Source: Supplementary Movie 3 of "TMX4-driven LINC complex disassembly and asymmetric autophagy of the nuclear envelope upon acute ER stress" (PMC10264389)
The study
The authors disturb the ER of cultured mouse fibroblasts with cyclopiazonic acid (CPA), a reversible inhibitor of the ER calcium pump, then wash it out, and examine the nuclear envelope during the stress and the recovery.

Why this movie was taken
It is the live-imaging part of the recovery experiments. Cells (NIH3T3 according to the methods) received 10 µM CPA for 12 h, then were imaged 5 h after washout, with 100 nM bafilomycin A1 to block lysosomal degradation. Two transfected markers are shown: HALO-NESPRIN3α with a far-red Halo ligand (evidently the red channel) labels the outer nuclear membrane; GFP-RAB7 (green) labels endolysosomes. Single panel, a small crop at the nuclear edge; confocal, one image per second at 63 nm per pixel as acquired, median filtered. No clock or scale bar is visible in the two frames seen.

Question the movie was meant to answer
During recovery from ER stress, how do the outer nuclear membrane marker and nearby RAB7 endolysosomes behave relative to each other over time?

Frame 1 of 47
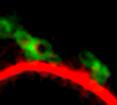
The outer nuclear membrane is a specialised part of the ER, continuous with it and sharing its lumen. NESPRIN3α normally stays there because its KASH tail binds SUN proteins across the perinuclear space, while its cytoplasmic end binds plectin and so intermediate filaments. CPA empties the ER calcium store, which impairs folding and triggers the unfolded protein response. In other work, cells recovering from such stress remove surplus ER through endolysosomes; the experiment asks whether outer nuclear membrane follows a similar route. Bafilomycin blocks the proton pump, so any captured NESPRIN3α should persist rather than be degraded, though it can also swell endolysosomes.

Five hours into recovery, NESPRIN3α forms a strong, continuous band around the nucleus, so the envelope is broadly intact here. Two groups of RAB7 endolysosomes lie against its cytoplasmic face, several showing RAB7 on the limiting membrane around a darker lumen. Weak NESPRIN3α signal rises from the envelope beside the larger group, and faint patches overlap the endolysosomes, including the inner edge of the most open one. These patches may be nuclear membrane already taken up, but contact, peripheral ER carrying the overexpressed marker, or blur could look the same. One frame shows proximity; transfer has to be seen over time.

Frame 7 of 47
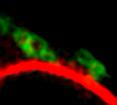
The endolysosomes stay held against the nucleus for these roughly six seconds. Both RAB7 groups keep their place beside the outer nuclear membrane and only jostle and change outline, as expected of organelles tethered to it or crowded there rather than travelling along microtubules.

The clearest change is in the gap between the groups, where weak NESPRIN3α signal builds from a faint haze into small projections and patches that persist over the last few frames, some seeming to join the envelope. This may be outer nuclear membrane bulging outward or adjoining ER carrying the marker; it is not yet enclosed by RAB7. The weak rise noted earlier beside the larger group has flattened, so it was not a stable outgrowth.

Within the larger group, a NESPRIN3α patch recurs inside the endolysosome farther from the gap, strongest midway and then dimmer. Its recurrence favours material inside or pressed against that organelle, but its entry was not seen. Signal in the open lumen merely flickers, so uptake there remains unproven.

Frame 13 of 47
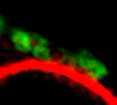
The endolysosomes are now rearranging at the nuclear surface. In the larger group, the outermost organelle rounds up and draws slightly away from the outer nuclear membrane, while the one nearest the gap stays in contact and ends as a compact RAB7 ring. The open organelle between them narrows to a wedge. Pulling by motors, squeezing by neighbours or tilting out of the focal plane could all produce this; no fusion or fission is resolved.

The smaller group spreads toward the gap, so faint RAB7 signal now reaches the weak NESPRIN3α patches there and partly overlaps one. That closes the distance between possible cargo and endolysosome, but RAB7 does not surround the patch, so this is approach or contact rather than capture.

NESPRIN3α in the open lumen still comes and goes within a second, too fast and irregular to read as uptake. The band itself remains continuous, so any membrane lost here would be a small, local portion.

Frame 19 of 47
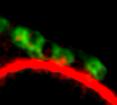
The outer nuclear membrane now appears to push out into a RAB7 endolysosome, the closest thing yet to capture. Between the two groups, NESPRIN3α signal first swells as a bulge continuous with the envelope, then projects into RAB7 signal and overlaps it for about two seconds. It ends as a bright knob at the organelle's nuclear side, with RAB7 curving over its cytoplasmic face. The knob still meets the envelope, so no release is shown, and an endolysosome pressed over a bulge could look the same. This would fit direct engulfment by the endolysosome, as in the micro-ER-phagy described in ER stress recovery; locally, SUN–nesprin links would probably have to loosen first.

This RAB7 organelle, which I took for a spreading edge of the smaller group, now stands apart as a separate one, while the remainder of that group compacts. In the larger group the wedge reopens into a dark lumen, and the outermost endolysosome again contains or overlaps a NESPRIN3α patch.

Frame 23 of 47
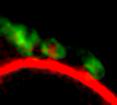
The RAB7 endolysosome now appears to draw a piece of outer nuclear membrane into itself, while that piece is still attached to the envelope. Over the first two seconds the NESPRIN3α knob reaches deeper into the organelle on a narrow stalk. The link then broadens again, so the bulge does not pinch off in one smooth narrowing. In the last second the endolysosome lifts slightly off the envelope toward the larger group and RAB7 strengthens on the nuclear side of the patch, yet a NESPRIN3α bridge still runs from the patch to the envelope.

Membrane that stretches with a departing organelle fits engulfment under way better than simple pressing against a bulge, but release is not yet shown. In micro-ER-phagy, ESCRT-III is needed for endolysosomes to take in ER vesicles, which otherwise remain beside them (PMC6838186). Here the membrane seems to enter before it is cut, so severing the bridge would be a further step whose machinery is unknown. The patch dims somewhat, more likely from focus or spreading than degradation, given bafilomycin and the short time. The envelope stays continuous, so any membrane being drawn in is small and local.

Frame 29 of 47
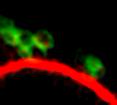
The endolysosome now frees its NESPRIN3α cargo from the envelope and carries it away, the strongest evidence so far that outer nuclear membrane was taken up and released. Within a second the bridge to the envelope breaks: a dark gap opens below, RAB7 surrounds the cargo on all sides, and NESPRIN3α appears as a bright patch with a weaker one beside it. Over about three more seconds the organelle moves outward and sideways until it touches the larger group, and the patch travels with it as the gap widens. Blur or pressing against a bulge would not produce this joint movement. A faint NESPRIN3α strand runs sideways toward the larger group as the bridge breaks, so a brief link through adjoining ER is not excluded.

The patch also shifts from mid-lumen to the rim, as a loose intraluminal vesicle would, though rotation of the organelle could look similar. It dims late, probably by leaving focus. The roomy lumen fits bafilomycin swelling. A pointed RAB7 extension still faces the nucleus, perhaps a tubule or remaining tether. Motors probably pull the organelle; contact with its neighbour is not shown to be fusion.

Another RAB7 organelle stays against the envelope, overlapping NESPRIN3α at its base. In the smaller group, a small RAB7 ring whose lumen was dark gains a weak NESPRIN3α patch near the end, set apart from the envelope in this plane; how it arrived is not seen.

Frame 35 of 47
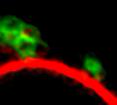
The endolysosome keeps its NESPRIN3α cargo and packs in among the larger RAB7 group, which supports true uptake of outer nuclear membrane. The cargo fades about two seconds in, until it is no brighter than the weak NESPRIN3α signal over RAB7 organelles in general, then returns inside the same RAB7 boundary, so the dimming was probably loss of focus rather than degradation. Across that gap, continuity rests on following the RAB7 ring. The cargo also moves from the nuclear-side rim through mid-lumen to the side facing the neighbouring organelles, as a vesicle loose in a bafilomycin-swollen lumen could, although the whole organelle may have turned.

RAB7 brightens where the organelles meet, probably because two limiting membranes overlap. That boundary persists, so this is docking or crowding, not demonstrated fusion. The pointed extension becomes a thin trailing tail, consistent with a tubule or a tether being stretched.

Beneath it, another endolysosome briefly opens into a ring on the envelope, with only faint, changing NESPRIN3α inside. In the smaller group, the small ring keeps its weak NESPRIN3α patch for about two seconds. NESPRIN3α signal then also rises from the envelope into that contact, so the patch can no longer be told from a bulge or from overlap. The envelope band remains continuous.

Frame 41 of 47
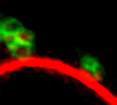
A second endolysosome, the one seated on the envelope beneath the cargo carrier, may now be starting its own uptake of outer nuclear membrane. It rounds from a pinched shape into a RAB7 ring. After faint early lumenal signal, NESPRIN3α builds at its nuclear side, and by about four seconds it projects from the envelope into the organelle. The projection then shrinks to the base, and at the end a dim NESPRIN3α patch fills much of the lumen, with RAB7 partly separating it from the envelope. This resembles the first capture, but no neck or clear release is seen, so a bulge indenting the organelle or blur from the bright envelope remains possible.

The first endolysosome keeps its NESPRIN3α cargo, now about 17 seconds after apparent separation. Its signal fluctuates but ends bright, fitting retention under bafilomycin. Its RAB7 tail vanishes within two seconds, by retraction, detachment or leaving focus. The bright RAB7 boundary below it persists, so the two lumens remain separate.

The smaller group still overlaps NESPRIN3α at its nuclear contact without resolved release.

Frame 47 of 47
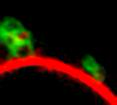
The first endolysosome still holds its NESPRIN3α cargo about 23 seconds after apparent separation, so a piece of outer nuclear membrane has probably been captured and stored. The cargo dims and brightens from second to second within the same RAB7 boundary, at its dimmest barely above the weak signal over neighbouring organelles, but it shows no steady decline here, as expected if bafilomycin prevents breakdown. The organelle stays packed against its neighbours, and the bright RAB7 border below it still argues against fusion. A faint RAB7 strand appears for about two seconds where the tail had been, so that tail may have left focus rather than retracted, although its attachment is not resolved.

The second uptake I suggested is not supported: the dim lumenal NESPRIN3α is gone within a second, then returns only as changing spots at the rim and, briefly, a knob at the nuclear base. The envelope may be repeatedly bulging into this organelle without being cut, or the signal may be blur.

Beside it, a small NESPRIN3α projection recurs on the envelope outside RAB7, possibly a bulge or adjoining ER. The smaller group keeps its overlap without visible release. The envelope stays continuous, consistent with piecemeal removal of outer membrane.

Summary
The outer nuclear membrane is part of the ER, so in cells clearing surplus ER after stress it could also be sent to endolysosomes. Here RAB7 endolysosomes already sit against the NESPRIN3α-labelled envelope at 0 s, and for about 12 s they jostle and rearrange while weak NESPRIN3α patches build between the two groups. By about 18 s NESPRIN3α bulges from the envelope into one endolysosome. Between about 18 and 22 s the bulge deepens on a link that narrows, broadens and narrows again, still attached at 22 s as the organelle starts to lift off. By 23 s the visible link is broken, leaving a NESPRIN3α patch inside a RAB7 boundary. By 28 s the endolysosome has carried this patch away from the nucleus, and by 34 s it is packed among its neighbours. The cargo fluctuates, fading almost to background at about 30–31 s, but recurs until 46 s, consistent with bafilomycin blocking breakdown. The envelope band stays continuous, so any loss was small and local, although the band is too bright as displayed to reveal slight thinning. Other endolysosomes overlap NESPRIN3α at the envelope without a resolved release.

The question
Partly, with one strong example. An endolysosome meets an outer nuclear membrane bulge (frame 19), surrounds it while it is still attached (frames 20–23), separates with NESPRIN3α inside its RAB7 boundary (frames 23–24), then moves off with it (frames 24–29) and keeps it (frames 35–47). This order, and especially the joint movement, favours direct uptake of outer nuclear membrane over chance overlap. A single optical plane cannot exclude a thin remaining link, including a faint strand running sideways at separation, or prove that the cargo is in the lumen. Adjoining ER carrying overexpressed NESPRIN3α could also be the source. Degradation is blocked, and without an unstressed control the movie cannot tie uptake to recovery or measure its frequency.

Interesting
First, the bulge enters the endolysosome before its link to the envelope breaks, whereas NESPRIN3α repeatedly projects into the endolysosome seated on the envelope (frames 36–47) without lasting capture. Bulging may be common and scission limiting, but blur is possible; confidence is low. In micro-ER-phagy, loss of ESCRT-III function leaves ER vesicles beside endolysosomes (PMC6838186). Fast volumetric super-resolution imaging with ESCRT-III depleted would show whether attached bulges or free vesicles accumulate here, and so which cut it makes. A small RAB7 ring in the other group also gains weak NESPRIN3α (frames 28–31) before envelope signal overlaps it; it may be another cargo, but its entry was not seen.

Second, the cargo-bearing endolysosome has a pointed extension that becomes a trailing tail (frames 29–36), vanishes, and may return as a faint strand (frames 44–45). It could be a recycling tubule or a stretched tether to the nucleus. The tail itself is fairly clear; its role and the strand's identity are uncertain. Labelling retromer, ER contact proteins and microtubules, or correlative electron microscopy, could separate these.

Third, bulging at one spot implies that the outer membrane locally separates from its SUN anchors, perhaps leaving the inner membrane behind. This is inference, since the inner membrane is unlabelled. Imaging SUN2 or an inner-membrane marker with NESPRIN3α would show whether the cargo is selective, and a SUN mutant that cannot bind nesprins would test whether anchoring restrains uptake.

